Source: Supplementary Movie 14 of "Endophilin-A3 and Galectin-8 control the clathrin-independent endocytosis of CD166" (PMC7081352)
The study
The authors examine how cultured human cells take up CD166 (ALCAM), a cell-surface adhesion protein and tumour marker. They test the role of endophilin-A3 (EndoA3), a BAR domain protein of the endocytic machinery, and ask whether these proteins matter for cancer cell adhesion and migration.

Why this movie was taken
It is a wound-healing (gap closure) assay on U2OS human osteosarcoma cells. Cells treated with siRNAs were grown to confluency in silicone inserts, and the insert was then removed to leave a cell-free gap. Four panels: columns are + EndoA3 (left) and − EndoA3 (right); rows are + CD166 (top) and − CD166 (bottom). Minus means siRNA depletion, so top left is the negative control siRNA, top right EndoA3 siRNA, bottom left CD166 siRNA, and bottom right both. Bright-field, 10× objective, no fluorescent marker. One image every 10 min; the printed clock (read as h:min) runs from 00:00 to 46:40. Scale bar 100 µm.

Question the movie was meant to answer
How do the cells at the edges move and how does the gap change over time in each of the four conditions?

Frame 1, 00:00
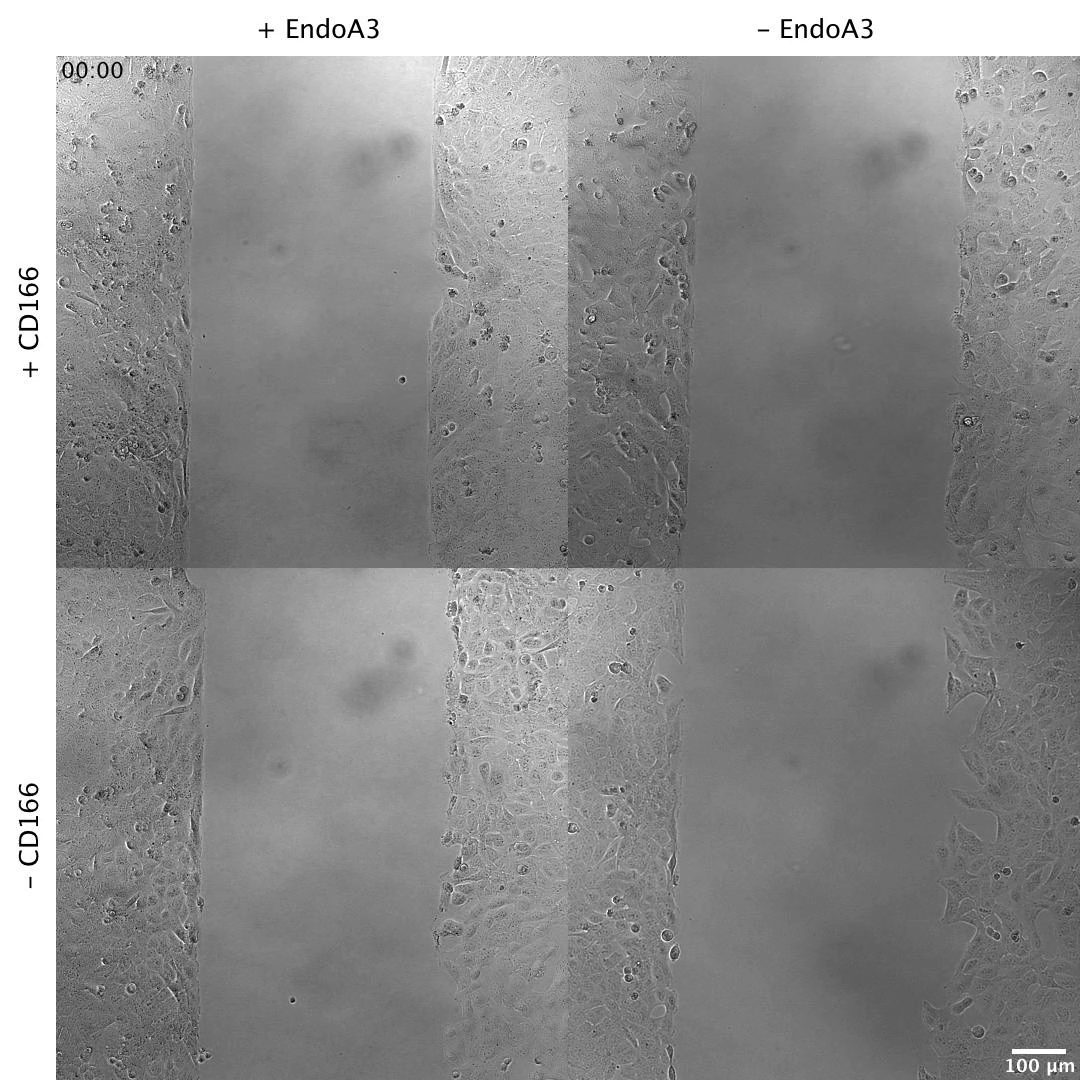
Each panel shows two sheets of U2OS osteosarcoma cells facing bare substrate. Cells at such a free edge normally lose contact inhibition on one side, polarise, extend actin-driven lamellipodia, grip the substrate through integrins and pull forward, while cell-cell adhesions determine how far neighbours move together or break away. CD166 is one of those adhesion molecules, binding CD166 on adjacent cells. EndoA3, a membrane-bending BAR protein, is being tested as part of the machinery that internalises it. Depleting each alone and both together asks whether losing the adhesion molecule, its proposed uptake factor, or both changes edge advance. Bright-field reports only cell shape and position, so neither protein nor its knockdown is visible here.

The sheets are at their starting state, with gaps of roughly 450–500 µm, slightly wider in the two EndoA3-depleted panels, so closure should be judged against each starting width. Most margins still keep the straight line moulded by the insert, with some edge cells stretched along it and few protrusions into the gap. In the double knockdown, one margin is already ragged, with concave bays between spread cells, probably from uneven seeding or detachment. Rounded cells scattered on the sheets may be dividing, dying or loosely attached.

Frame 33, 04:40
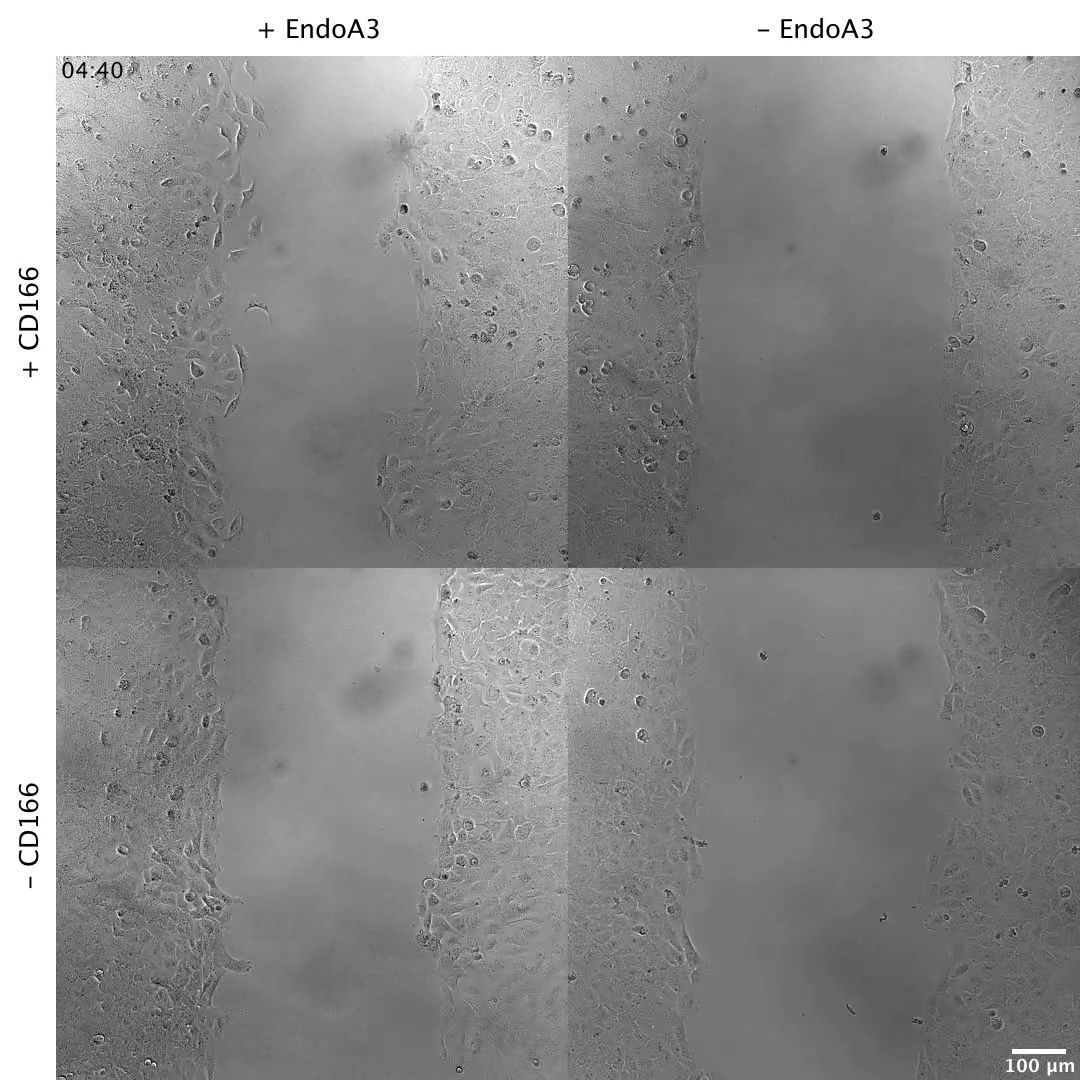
The control cells have switched from a static edge to active migration, while the depleted sheets are moving off more slowly. The control gap has narrowed by roughly 100 µm or more. On one side, leaders have spread apart into crescent-shaped and elongated cells, one standing clear of its neighbours; on the other, a multicellular tongue advances, so scattered and collective movement coexist. Broad, curved fronts suggest lamellipodia pulling against integrin adhesions.

CD166-depleted margins advance perhaps half as far and stay mostly continuous, with a few cells protruding. EndoA3-depleted edges have barely moved and remain nearly straight. In the double knockdown, cells have filled the ragged margin's bays, showing that they can still spread, but overall advance is small.

Simple release from CD166 adhesion would predict looser, faster edges, which is not seen here. CD166 and its uptake may instead help edge cells polarise or renew their contacts, but differences in density or cell health could also delay the start in these single fields.

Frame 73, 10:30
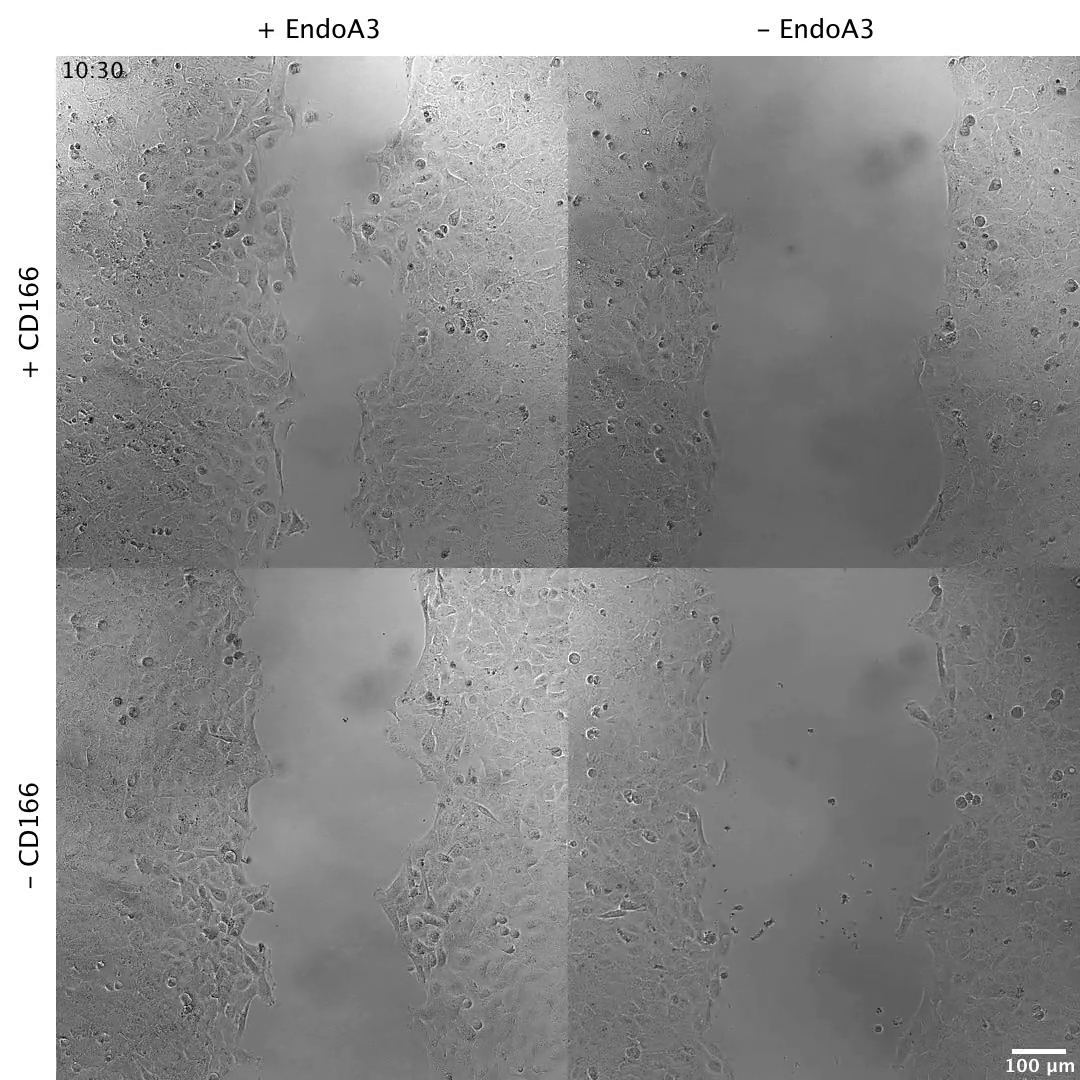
The control and CD166-depleted sheets are now both migrating steadily, while the EndoA3-depleted sheet has only begun to move. The control gap shrinks by roughly another 150 µm, to about 150 µm on average, with the nearest opposing leaders only about 75 µm apart. The sheet catches up with its early leaders on one side, while a few cells break ahead on the other.

CD166-depleted sheets close roughly 100 µm and their fronts become scalloped. Broad lamellae pull out into persistent points, with smooth concave edges between them, probably held under actomyosin tension. Neighbours follow in groups, so enough adhesion remains for collective movement without normal CD166 levels, and part of the early lag looks like a delayed start.

EndoA3-depleted sheets have narrowed their gap by only about 65 µm since the start, with a few spindle-shaped or spread cells protruding. The double knockdown has narrowed by about 110 µm, partly by filling its ragged bays, so it already moves ahead of EndoA3 depletion alone; its drifting clumps are detached material rather than migrants. The strongest slowdown thus goes with losing EndoA3 while CD166 is still present. Uncleared CD166 might hold the cells back, or other EndoA3 cargoes such as L1CAM and ICAM1 (PMC12457278) might matter, though single fields cannot exclude differences in cell health.

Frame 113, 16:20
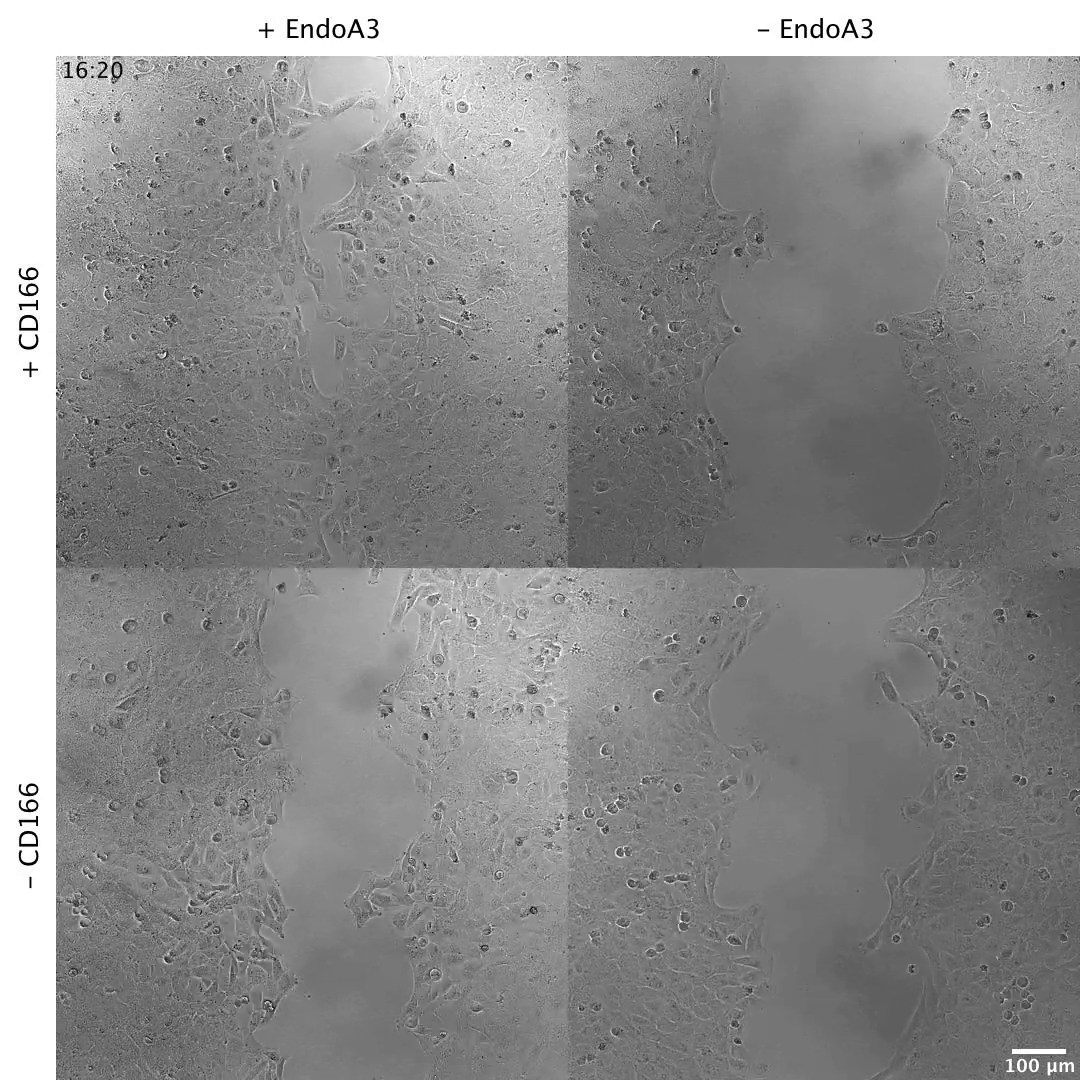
The control sheets have met and are knitting into one monolayer. Cells first bridge the gap between about 12:20 and 13:30, and by 14:40 one broad stretch has closed. Along roughly half the gap, cells from both sides now interleave with no clear seam, so CD166 on opposing cells could engage, though nothing here reports it. Elsewhere, elongated cells bridge or border small bays up to about 150 µm wide.

CD166-depleted sheets keep migrating but lag, with about 230 µm left between most of their margins. Their most advanced multicellular tongue moves forward early, then its tip stalls while cells rearrange behind it. Leaders may outrun the support or traction of their followers.

EndoA3-depleted edges change shape more than position: points of a few cells protrude 50-100 µm, while the concave arcs between them hardly advance and the gap still averages about 370 µm. Cells along the arcs probably protrude little or are held back by the sheet behind them. Edge tension alone is a poor explanation, because in other epithelia the actin cable along a concave edge helps pull it forward (PMC4510701). Double-depleted sheets show similar arcs but advance farther, to about 300 µm on average and about 200 µm at the leading points. Removing CD166 therefore does not worsen EndoA3 loss here, which argues against simply additive defects, though one field per condition cannot settle this.

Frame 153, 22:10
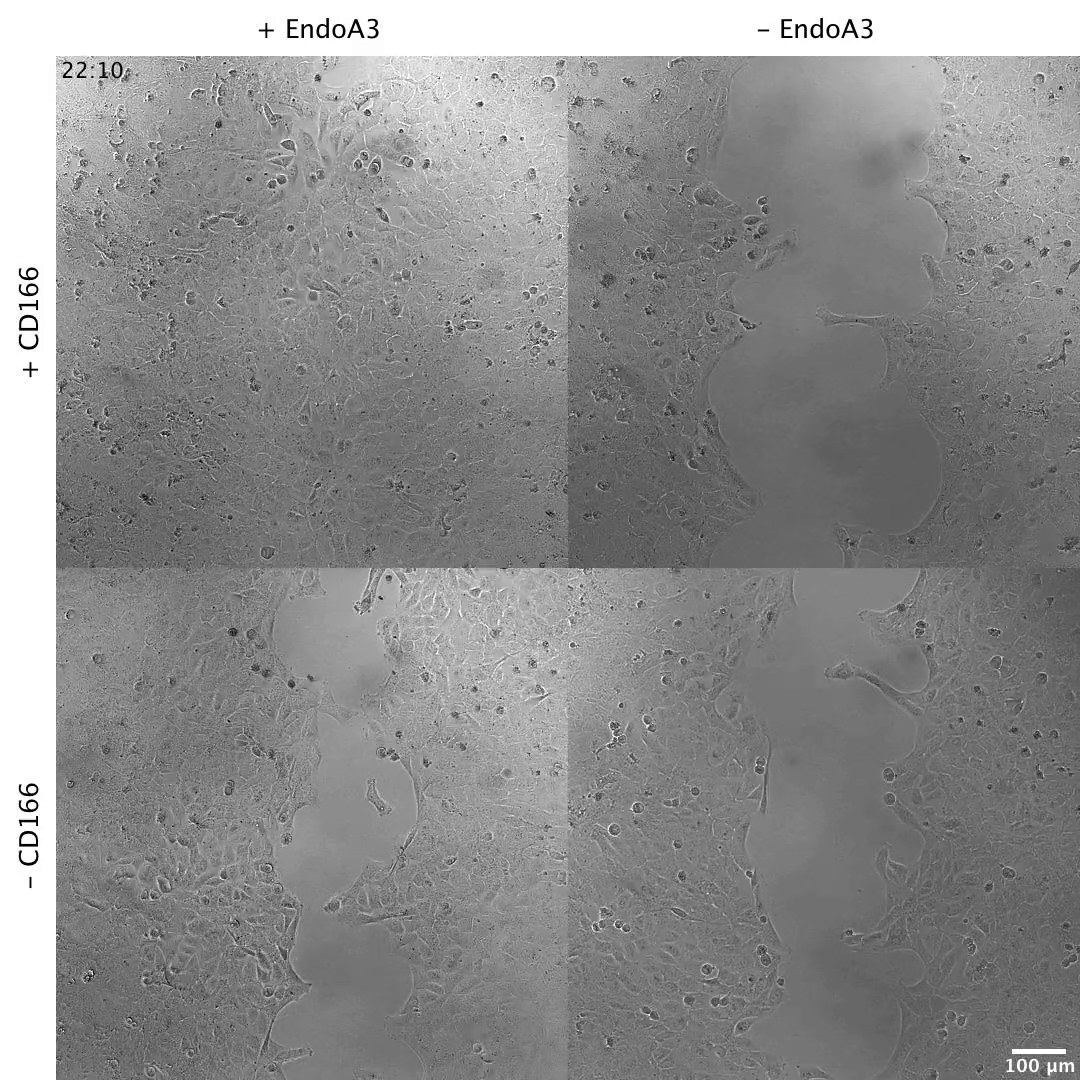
The control sheets have finished closing, apart from a small bay at the field edge, and the interleaved cells now form one layer. Rounded and spindle cells near the last opening are probably dividing or still rearranging.

CD166-depleted sheets are beginning to join, leaving arc-edged bays roughly 200 µm wide. An elongated cell at one margin rounds up around 19:00, becomes a pair by 19:20 and spreads into the gap by 19:50, probably a division at the front. A separate rounded cell settles in mid-gap at about 19:30, spreads from 20:00 and joins these cells by about 21 h, so that by 22:10 it nearly completes a bridge to the other side. The stalled tongue regains only some tens of µm and nearly touches the opposite margin. Another rounded cell lands in one bay around 18:00, attaches and elongates but hardly travels, so the substrate supports spreading, which alone does not produce directed advance.

EndoA3-depleted cells reach farther than their sheet follows. One slender cell extends roughly 100 µm, while the broad arcs advance little and stay about 400 µm apart. Double-depleted margins again do better, with leaders reaching within about 100 µm of the opposite side and the remaining gap mostly 200-300 µm wide. Individual EndoA3-depleted cells can evidently protrude; poor follow-through, perhaps from weak follower traction or contraction of the sheet behind, may limit closure.

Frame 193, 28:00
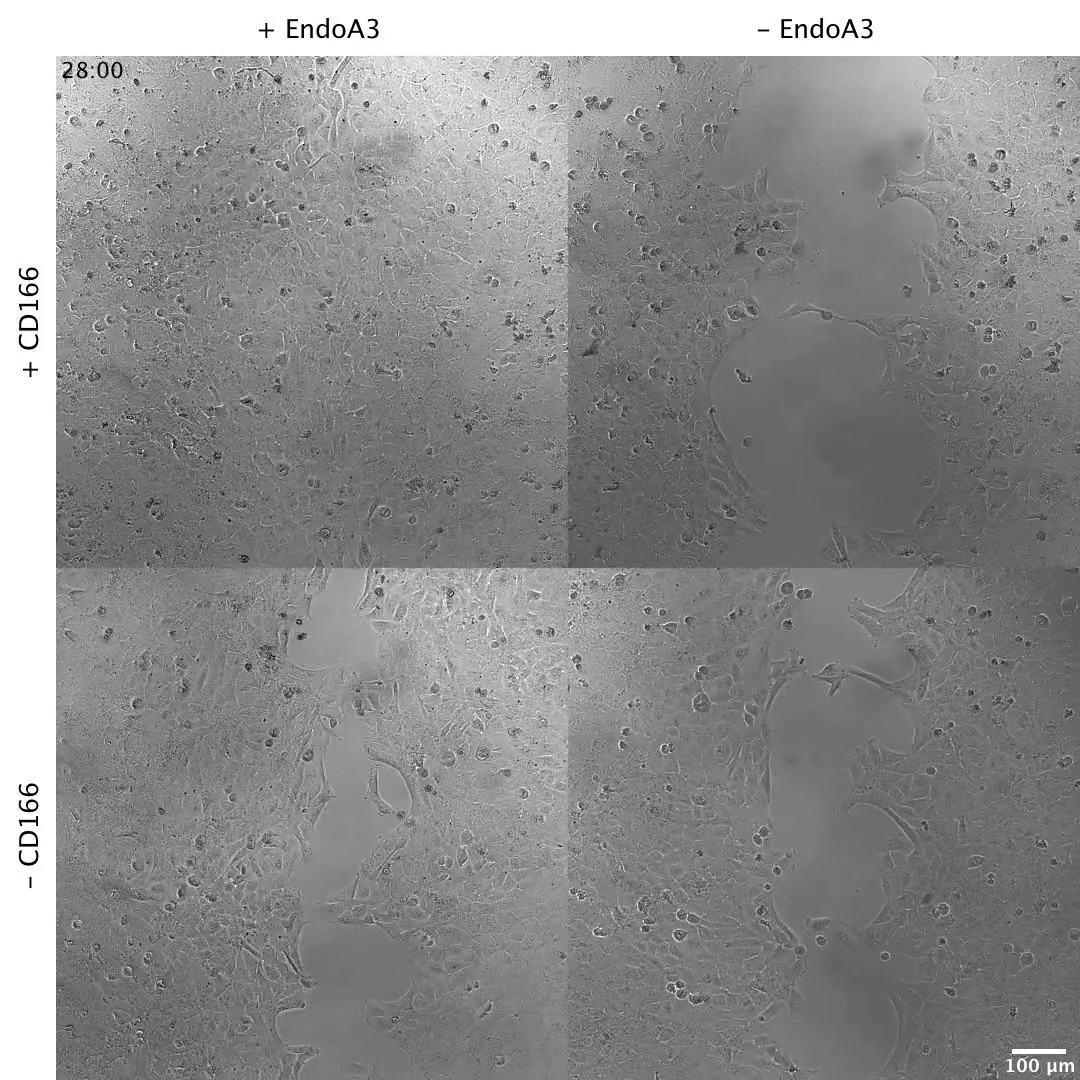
The remaining gaps are now closing mainly where opposing cells meet and neighbours follow along those bridges. The control sheet, already joined, has sealed its last bay.

CD166-depleted sheets fuse across the upper bridge, while the middle opening narrows to about 100 µm. The lone cell stays almost in place, stretches, and is incorporated as the margin's cells reach it, enclosing a small lens-shaped hole. These cells can still make contact with CD166 depleted, probably using other adhesion molecules. Their lower tongue remains stalled just short of the opposite side.

EndoA3-depleted cells finally show local follow-through: one group widens its front, narrowing the middle gap to about 250 µm, and the slender cell's tip comes within about 20 µm of the opposite margin. The large arc below stays over 400 µm wide, so closure is patchy rather than blocked. Double-depleted sheets still do better. Protruding cells meet a nearly stationary leader, and bays shrink to about 150-270 µm. Lower down, the cell at the tip of one tongue breaks free by about 24:00 and crosses nearly to the opposite margin alone, with the tongue following behind. These cells can therefore both detach and travel, and the two depletions continue to look non-additive.

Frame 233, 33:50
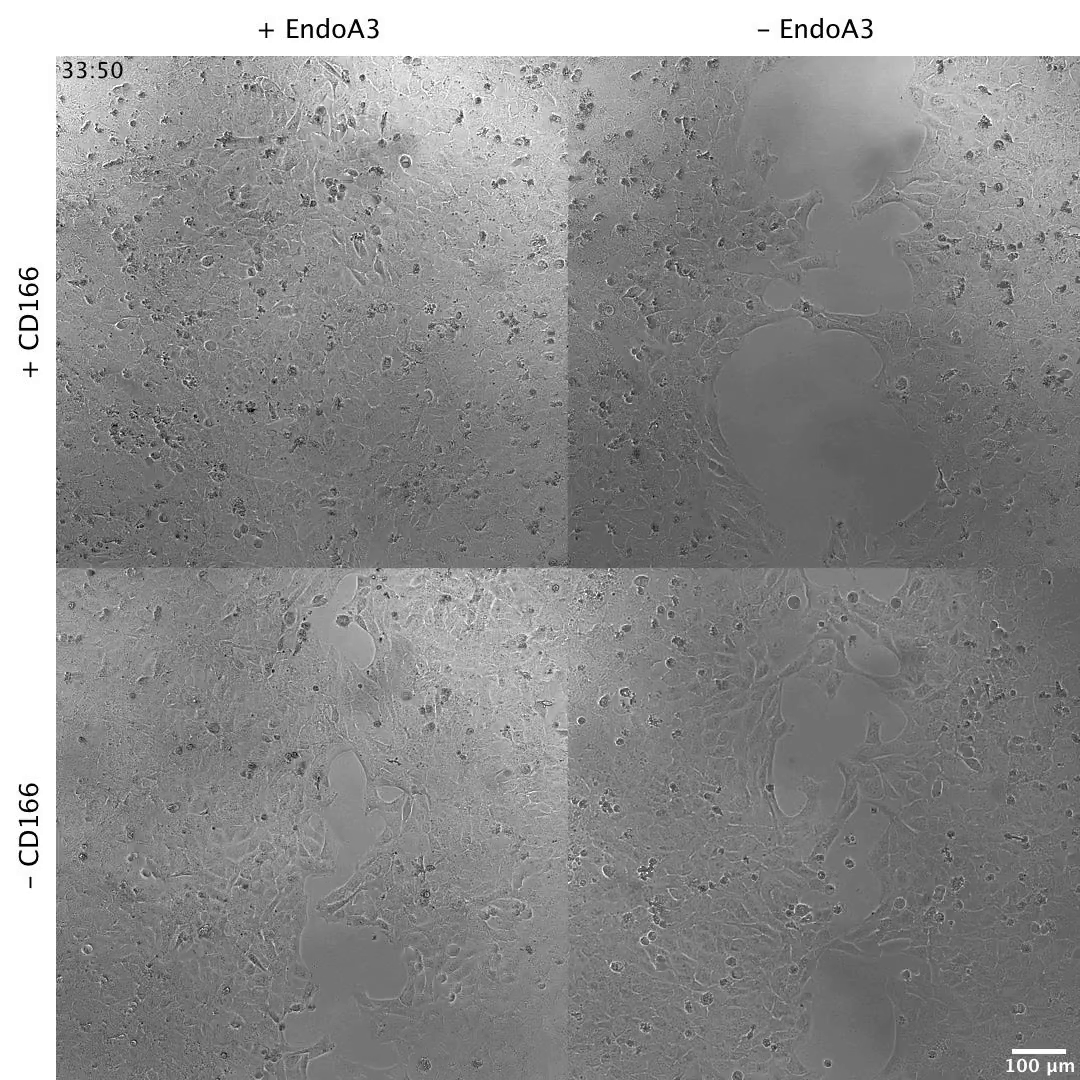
Closure is now driven by bridges: once a few cells span the gap, neighbours crowd along them and cut the remaining space into enclosed openings. CD166-depleted sheets broaden their upper junction into a multicellular layer. The opening above it shrinks steadily to about 70 µm, and cells stretch across the lens-shaped hole, nearly filling it. Their lower tongue, though, pulls back about 20 µm by 30-31 h, regains most of this, and remains unjoined.

EndoA3-depleted cells complete their slender bridge in steps. Its leading cell separates from its followers around 28:40 and joins the opposite margin by about 30 h; the followers then reconnect, making a continuous band by about 33 h. Opposing leaders above it come within about 60 µm. The large arc below, about 400 µm across, hardly moves. Smooth-edged cells there probably have little protrusive activity, and a weakly curved actomyosin edge would gain little inward pull.

Double-depleted sheets change most: one margin advances over 100 µm, cells join at several places, and the gap splits into separate bays. They now approach the CD166-depleted sheets, further weakening a simply additive reading in these single fields. The control stays closed.

